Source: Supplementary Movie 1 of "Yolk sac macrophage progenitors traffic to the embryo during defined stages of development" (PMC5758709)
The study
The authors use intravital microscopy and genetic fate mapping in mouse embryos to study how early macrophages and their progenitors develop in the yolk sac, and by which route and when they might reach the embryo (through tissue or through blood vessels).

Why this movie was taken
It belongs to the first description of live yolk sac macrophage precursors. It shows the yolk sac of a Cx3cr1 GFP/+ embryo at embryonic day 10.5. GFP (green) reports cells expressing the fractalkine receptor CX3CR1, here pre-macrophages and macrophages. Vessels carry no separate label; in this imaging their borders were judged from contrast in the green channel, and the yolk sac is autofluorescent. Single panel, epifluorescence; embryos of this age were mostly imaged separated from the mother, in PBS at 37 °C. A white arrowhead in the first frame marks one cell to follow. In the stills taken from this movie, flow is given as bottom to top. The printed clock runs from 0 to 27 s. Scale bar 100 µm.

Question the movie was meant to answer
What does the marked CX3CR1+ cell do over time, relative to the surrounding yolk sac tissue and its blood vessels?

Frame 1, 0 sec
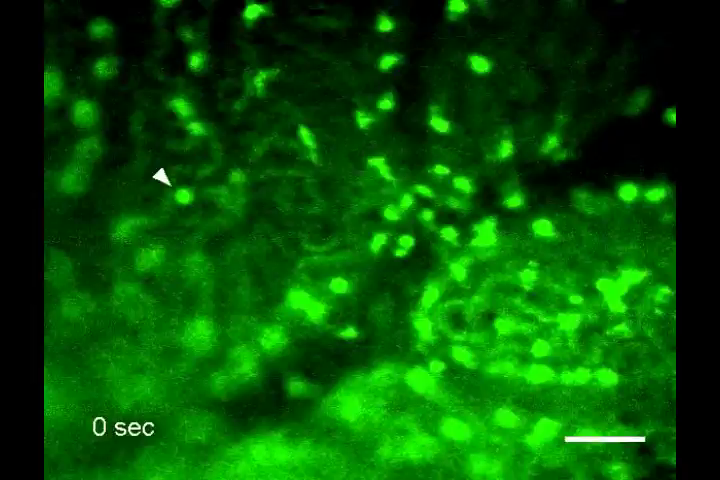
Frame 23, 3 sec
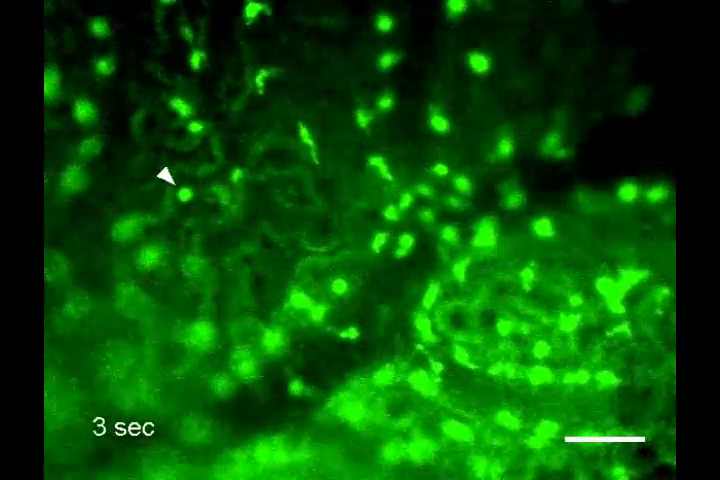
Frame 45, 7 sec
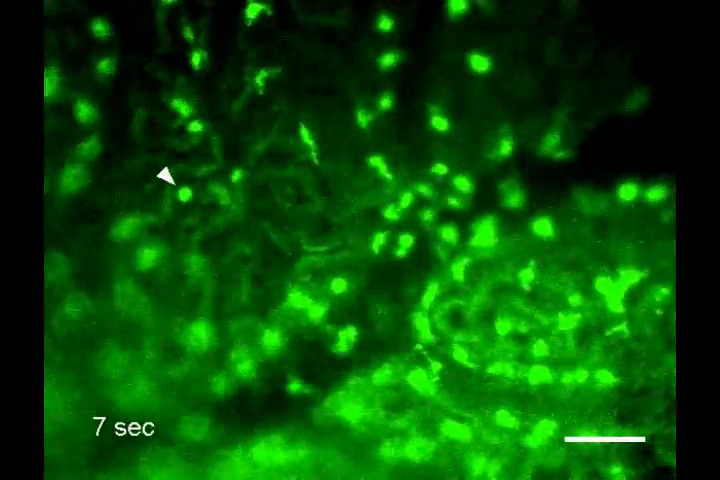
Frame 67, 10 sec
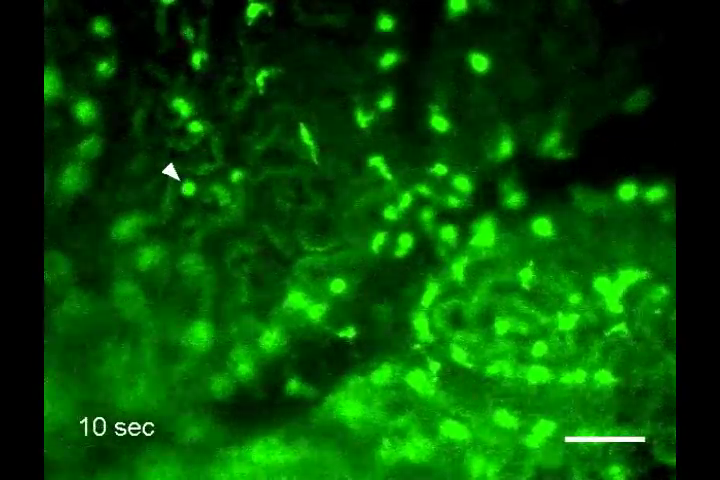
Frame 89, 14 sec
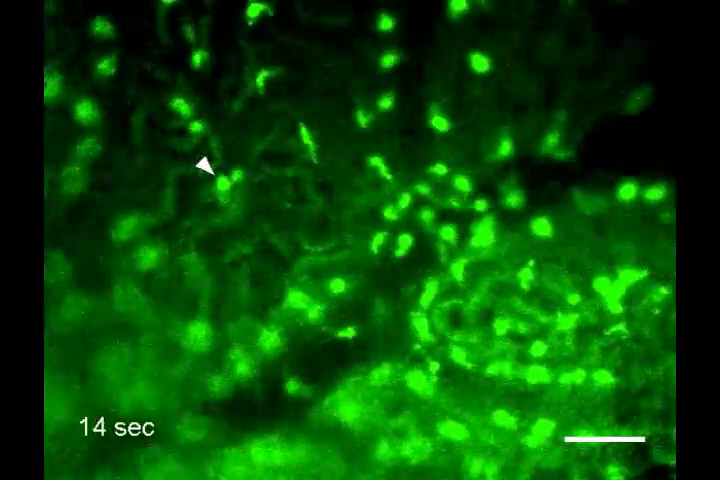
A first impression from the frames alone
The marked cell is mobilised in graded, halting steps, not by one clean release. Seen: the cell rests for about 9 s, shifts several µm, then moves at roughly 10 µm/s along a bent path. It creeps at about 4 µm/s at 14-17 s, bursts just before 20 s, slows again, then speeds up to about 140 µm/s and leaves at about 23 s. It stays compact and shows no processes. Established: crawling is far slower, and sudden loss of anchorage into brisk flow should give one fast step. Inference: the cell may already have been inside a narrow plexus branch at 0 s, lodged or weakly bound, and was squeezed or rolled through before reaching a better-perfused vessel. 'Entry into the bloodstream' would then mean dislodgement within the lumen rather than wall crossing. Crossing just before or during the first slow phase is not excluded.

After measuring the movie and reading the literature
Marked cell leaves gradually, perhaps already inside vessel
The yolk sac macrophage precursor shown "entering the bloodstream" rests for about 9 s and then gathers speed over about 14 s, and although no label shows which side of the vessel wall it started on, it looks more like release from inside a small vessel than a cell crossing its wall.

What cannot be tested comes first: this recording has no endothelial or plasma label and no depth, so which side of the wall the marked cell started on is inferred, not seen.

What is seen, in one cell, agrees with the first reader. The round CX3CR1+ cell is still for about 9 s, moves at 8-18 µm/s, slows to about 3-9 µm/s at 14-17 s at a bend beside a stationary neighbour, then accelerates to about 25, 48 and finally 110-150 µm/s. Drift is negligible. The burst and pause near 20 s are smaller than described. Meanwhile 3 of 3 cell passages in the large vessel are fast, over 200 µm/s, so a general stop of flow is not the cause. Local flow could not be measured.

Was the cell already in the vessel? Evidence for: the vacated site is dark, with 7% of nearby points as dark, and the track runs in dark lanes before (p=0.028) and after (p=0.005) the neighbour when compared with random placements. The authors' outline in Fig. 1g includes the cell in the first still. Evidence against or neutral: the whole path is not significantly dark (p=0.16), the middle is bright, 4 of 16 directions from the resting site show no wall, the segments were chosen afterwards, and the outline may have followed the track. I put a luminal start at about 65%. Squeezing is not supported: the cell is round while isolated and the measurable lane is as wide or wider.

Movie 2 gives the only other testable departure. Its cell, which the authors describe as re-adhered inside a vessel, is still until 60 s and then ramps through about 5, 20, 47 and 175 to nearly 300 µm/s in about 6 s. Two of two marked departing cells are therefore graded. This fits release of an arrested intravascular cell but does not exclude late crossing in Movie 1. Movie 6 shows a cell slowing, running and stopping, without release.

The paper reports rolling and re-adhesion and presents this movie as entry. In review the authors said entry happens 'from one second to the next'; the movie shows about 14 s. The nearest work, PMC5341067, saw progenitors bud into the lumen, vanish within one frame, and one perivascular cell enter and move slowly. What remains new is the seconds-scale ramp in two cells. Its value is mainly cautionary: this clip alone does not demonstrate wall crossing, nor does it rule it out.

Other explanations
1. Wall crossing just before 0 s or during 0-10 s, then rolling (about 25%). For: no depth information; cell at the lumen edge in Fig. 1g; the 9-10 s shift could be the final step. Against: dark site, no visible deformation, and crossing normally takes minutes (established knowledge).
2. Whole-vasculature flow stop and restart (under 5% as sole cause). Against: 3 of 3 large-vessel passages are fast during rest and creep. Local flow could still be slow: no red-cell texture above background was detectable, and a detection control for unlabelled cells does not exist here. Traffic rises at about 22 s, so a flow increase may add to the last acceleration.
3. Squeezing through a lumen narrower than the cell: not supported. Lane width 18-25 µm early, 24-32 µm later, against a cell of 15-19 µm; width beside the neighbour could not be measured.
4. Hold-up by a resident GFP+ cell: the slowest creep is about 7-15 µm from one; speed-distance rho 0.25, p=0.06 before 20.8 s. Not established; the bend is at the same place.
5. Drift or tracking artefact: excluded in the main movie. In Movie 2, arrow steps at 24, 36, 38 and 57 s coincide with whole-field shifts and were discarded.
6. Tissue lying above or below a dark lane (remaining about 5%): cannot be excluded in epifluorescence.

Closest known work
Nearest: PMC5341067 (opened). Mouse yolk sac erythro-myeloid progenitors round up, bud into the lumen and 'suddenly' disappear within a single frame; an EMP-derived cell seen perivascularly enters circulation and then moves far slower than nearby circulating cells. Same: progenitor release, and slow intravascular motion beside fast cells. It also documents a perivascular-to-circulating cell, which favours the rival of true entry. Different: earlier stage, hours-long time-lapse that does not resolve seconds.
PMC5758709 (source, opened): same movie; rolling and re-adhesion reported, release kinetics not analysed.
PMC7858264 (passages read): fetal yolk sac imaging guide; rolling and adherent leukocytes occur with surgery alone.
What is left as new: the seconds-scale speed ramp in two marked cells. Other search hits were seen only as abstract openings.

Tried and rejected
Whole-path dark-lane test: not significant (p=0.16); the significant segments were split at the neighbour after seeing the path, so they are exploratory. Speed against distance to stationary cells: weak. Red-cell texture along the path: not above background, so local flow is not testable. Traffic counts: contaminated by brightness and compression, qualitative only. Lumen width at frame 85 failed beside the bright neighbour. Frame-to-frame speeds of large-vessel cells are jittery (25-931 µm/s steps), so only averages are used. Movie 2 arrow steps at 24-57 s: field shifts; its last 1599 µm/s value discarded. Movie 6: the marked cell, roughly, slows (frames 43-52), runs faster (58-70) and stops by frame 91; it shows halting motion but cannot test release.

